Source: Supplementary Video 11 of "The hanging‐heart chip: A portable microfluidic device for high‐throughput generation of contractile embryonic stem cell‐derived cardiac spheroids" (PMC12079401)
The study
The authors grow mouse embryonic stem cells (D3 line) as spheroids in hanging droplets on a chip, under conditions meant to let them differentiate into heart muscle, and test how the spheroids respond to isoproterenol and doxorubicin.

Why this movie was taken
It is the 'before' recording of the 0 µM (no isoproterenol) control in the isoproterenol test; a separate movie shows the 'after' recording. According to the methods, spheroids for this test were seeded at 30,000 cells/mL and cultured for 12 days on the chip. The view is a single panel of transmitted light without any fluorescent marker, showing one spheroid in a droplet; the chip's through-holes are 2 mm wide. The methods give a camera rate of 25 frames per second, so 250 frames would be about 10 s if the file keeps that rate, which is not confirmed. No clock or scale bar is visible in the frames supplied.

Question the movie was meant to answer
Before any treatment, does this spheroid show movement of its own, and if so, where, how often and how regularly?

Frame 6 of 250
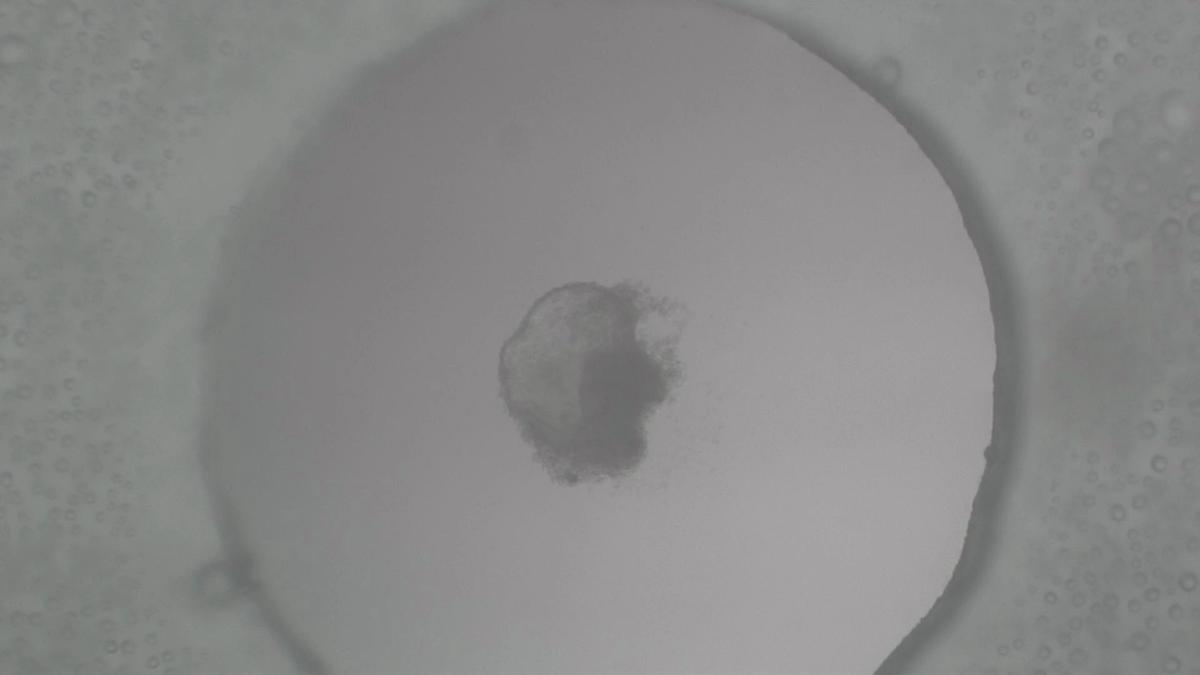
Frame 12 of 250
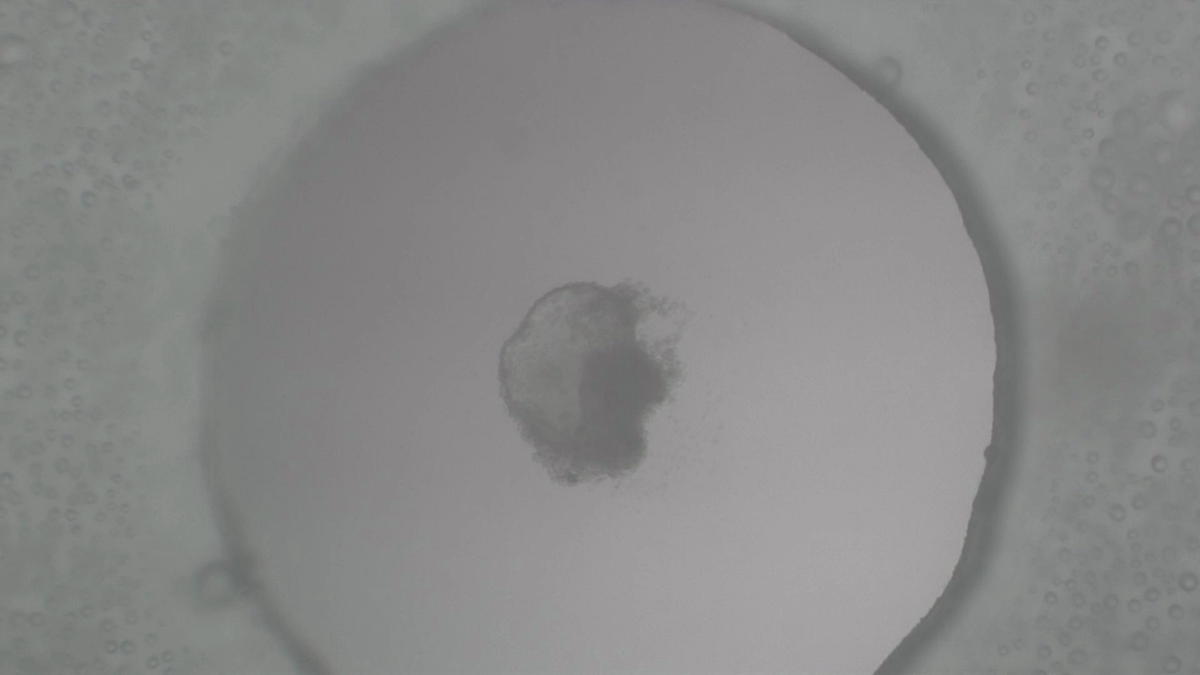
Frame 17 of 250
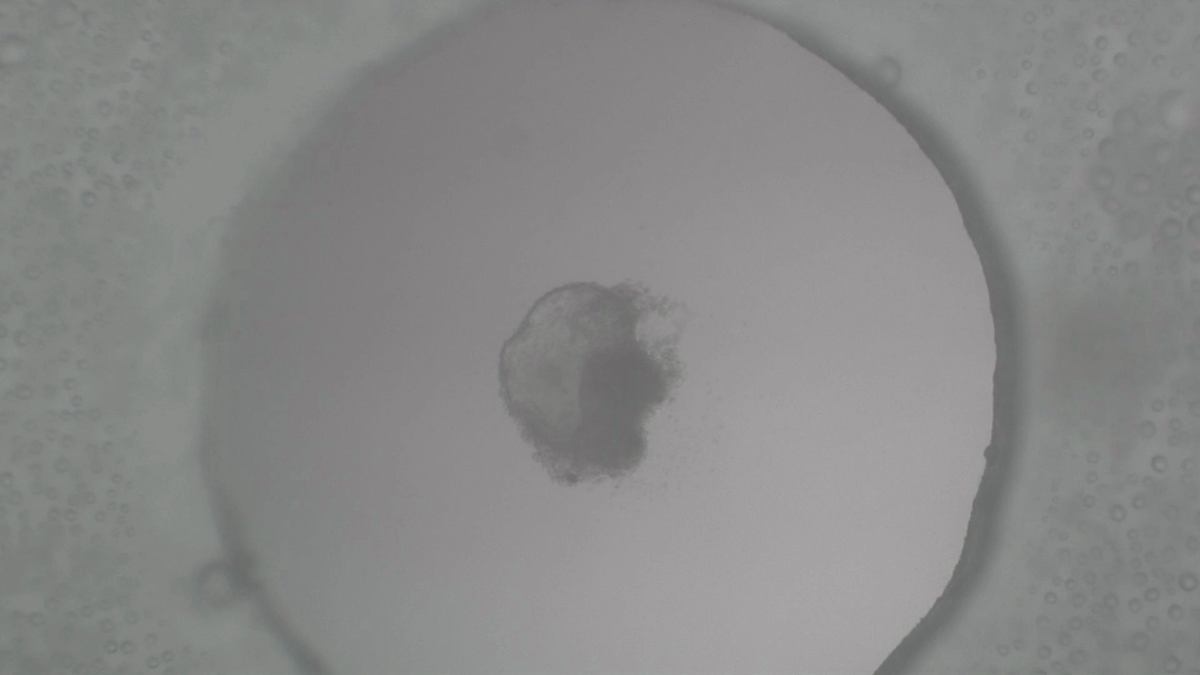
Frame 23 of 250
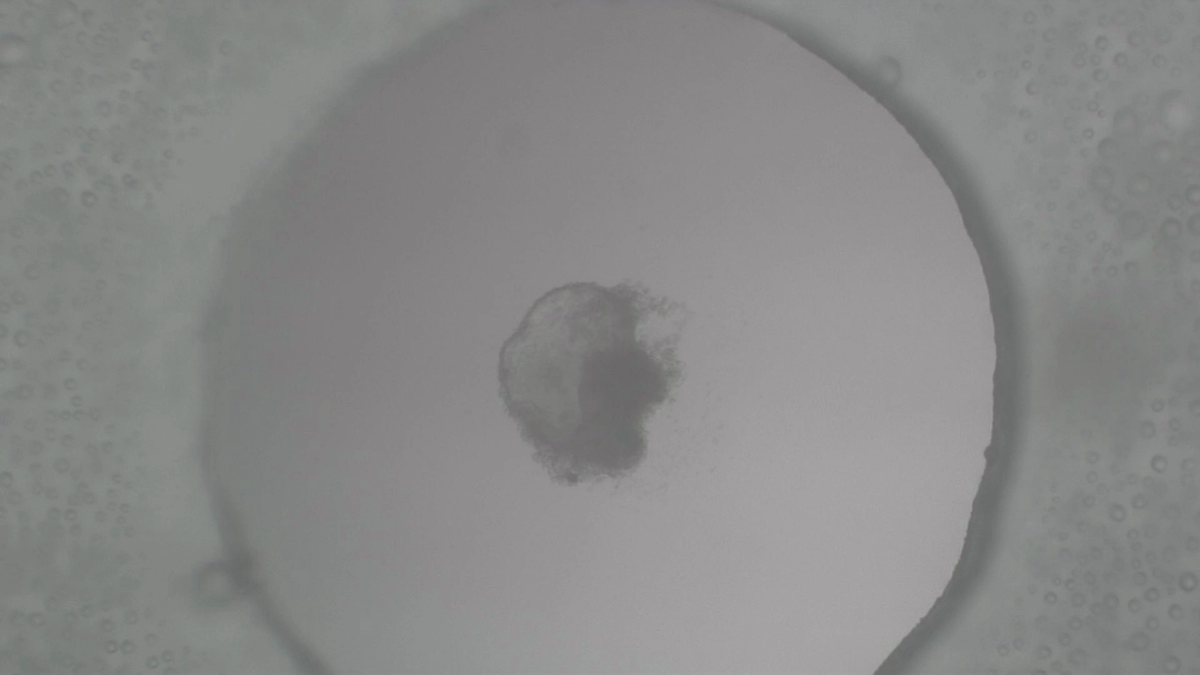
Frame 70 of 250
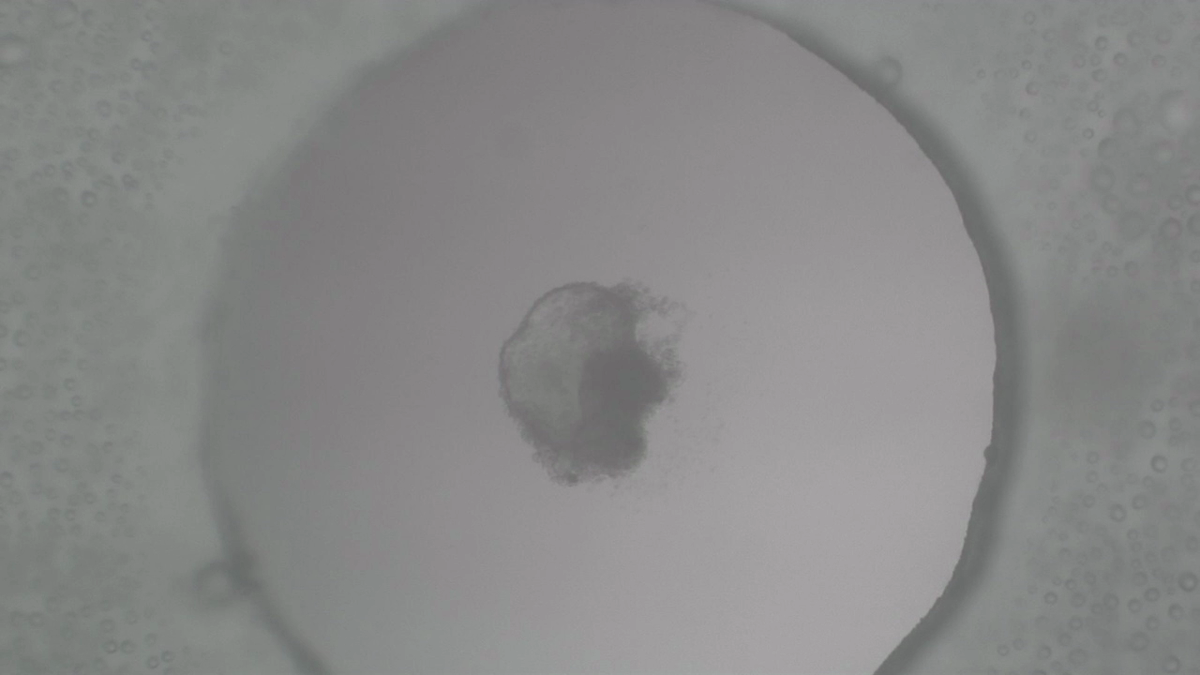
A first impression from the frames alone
The beat keeps time better than the notes state: all thirteen peaks fit one constant period with no accumulating drift. The notes give peaks at frames 2, 22, 42, 61, 81, 101, 120, 140, 160, 180, 200, 219 and 239. A fixed 19.75-frame clock starting at frame 2 predicts each of them to within half a frame. The mix of 19- and 20-frame intervals is therefore what rounding alone would give. Independent random errors in each interval would add up over twelve beats, and none build up here, so the true beat-to-beat jitter is probably well below the one-frame limit quoted in the notes. Embryoid bodies and stem cell cardiomyocytes often show more interval variability. Coupling many noisy pacemaker cells through gap junctions could average the noise away, which is inference. Ten seconds cannot show slow variability.

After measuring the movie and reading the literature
Steady beat is ordinary; movie timing looks uneven
One small heart-muscle ball beats 13 times at a steady pace, but its intervals vary by roughly 1 to 3 percent, ordinary for such tissue, and the movie file probably skips camera frames, so finer timing cannot be read from it.

What cannot be tested comes first: nothing here shows why the beat is steady, and these files cannot resolve jitter below about 1%, because their frames are probably unevenly spaced.

The spheroid does beat, steadily. Patch tracking finds all 13 listed contractions, strongest at the roof and shoulder of the cyst, while the well edge and chip surface stay still. The mean period is 19.74 file frames.

The stronger claim, a perfect clock plus rounding, is not supported. The reader pinned the clock to the first and last peaks; random interval errors of 1% would still pass his test 11.5% of the time, and a perfect clock only half the time. Fitting between frames gives intervals from 19.0 to 20.4 frames, SD 2.0%, with one beat 0.7 frame early. On an even time base a perfect clock would scatter by 0.08 frame; the tissue scatters by 0.28, and separate parts of it share the deviations.

Shared deviations could also come from the camera. Lamp-flicker bands act as a second clock, and their step doubles on 52 of 249 frames in this movie, about one in 4.8. The likely reading, an inference, is a roughly 30 fps recording cut to 25 fps. Four movies show it, three cleanly. But using these skips to correct the beat times helped in one movie, did nothing in one and made two worse, so the correction is not validated. After refitting, scatter exceeds that of a perfect clock in three of four movies; in the fourth, the same spheroid's 'after' movie, it does not. I therefore give 1-3% variation about 75% and a much steadier clock about 20%. Eleven intervals cannot tell accumulating from self-correcting errors, and estimators disagree in sign in the 'after' movie.

Three of five other movies are similarly regular, one could not be timed, and one is plainly irregular (CV 16%, four intervals), so the method can see irregularity. That movie is titled 'after 1 uM' but resembles the paper's plotted 'before' trace, so movie labels need caution.

The paper calls the contractions rhythmic and plots a regular trace in Figure 5a, without measuring variability; the image of Supplementary Fig. 9 was not opened. Published embryoid bodies vary by 2-3% at nearly this rate, so the steadiness is ordinary. Gap-junction averaging is untested, and clustering does not always lower variability.

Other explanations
(1) Much steadier clock (jitter under about 0.5%), scatter from frame timing and measurement: for, s014 cannot be told from a perfect clock and predicted skip error in main is 0.9%; against, 3 of 4 movies exceed the perfect-clock range and correction does not shrink main to the floor. About 20%.
(2) Accumulating against self-correcting interval errors: lag-1 interval correlation in main is -0.17, -0.33, -0.44 and -0.41 by estimator; in s014 it is +0.27 or -0.43/-0.49; in s009 it changes from -0.30 to +0.12. Undecidable. The reader's clock is pinned to first and last beats; random-walk jitter of 1% passes his half-frame test 11.5% of the time, 2% jitter 2.3%, a perfect clock only 50%.
(3) Flicker posing as beat: rejected; flicker period 21.8 file frames against 19.74, and controls do not move with the beat.
(4) Double flicker steps are a lamp or exposure effect, not dropped frames: not excluded, given the mixed beat test.
(5) Gap-junction averaging: untested by any movie; a cluster study found variability not always reduced. A single dominant pacemaker fits equally well.

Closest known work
Nearest: PMC6773847 (opened), beat rate variability of beating embryoid bodies: 21 hESC, 1.30 Hz, SDNN 17.21 ms, CV 0.020; 19 hiPSC, 1.26 Hz, SDNN 26.37 ms, CV 0.030. Same: beating clusters, similar rate (1.27 Hz if the file is 25 fps) and about 2% variability. Differs: human cells, recordings of minutes; its earlier mouse ES work was not opened. What is left as new: nothing biological; only the file-timing caution. PMC8178324 (opened): video CVs of mouse primary and hES clusters against single cells; clustering did not always reduce CV. PMC3123623 (opened): coupled cardiomyocyte pairs, CV falls or rises. PMC9541716 (opened): interval variability in murine ventricular cultures over 15 min.

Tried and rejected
Whole-region brightness as beat signal: dominated by lamp flicker. Integer peaks as proof of very low jitter: weak test, pinned to end points. Sub-frame fit on even time as pure 1.4% biological jitter: withdrawn as a clean estimate once double flicker steps appeared. Frame-skip correction as a cure: it did not reveal a perfect clock and, as a warp of beat times, made scatter worse in s012 (CV 2.97 to 4.47%) and s009 (2.72 to 5.12%); predicted error correlated with residuals 0.45, 0.33, -0.16 and 0.00 in main, s014, s012, s009. First flicker script failed from an indexing error and one plot was empty; both redone. Not run: a finer camera, longer recordings, a gap-junction blocker.

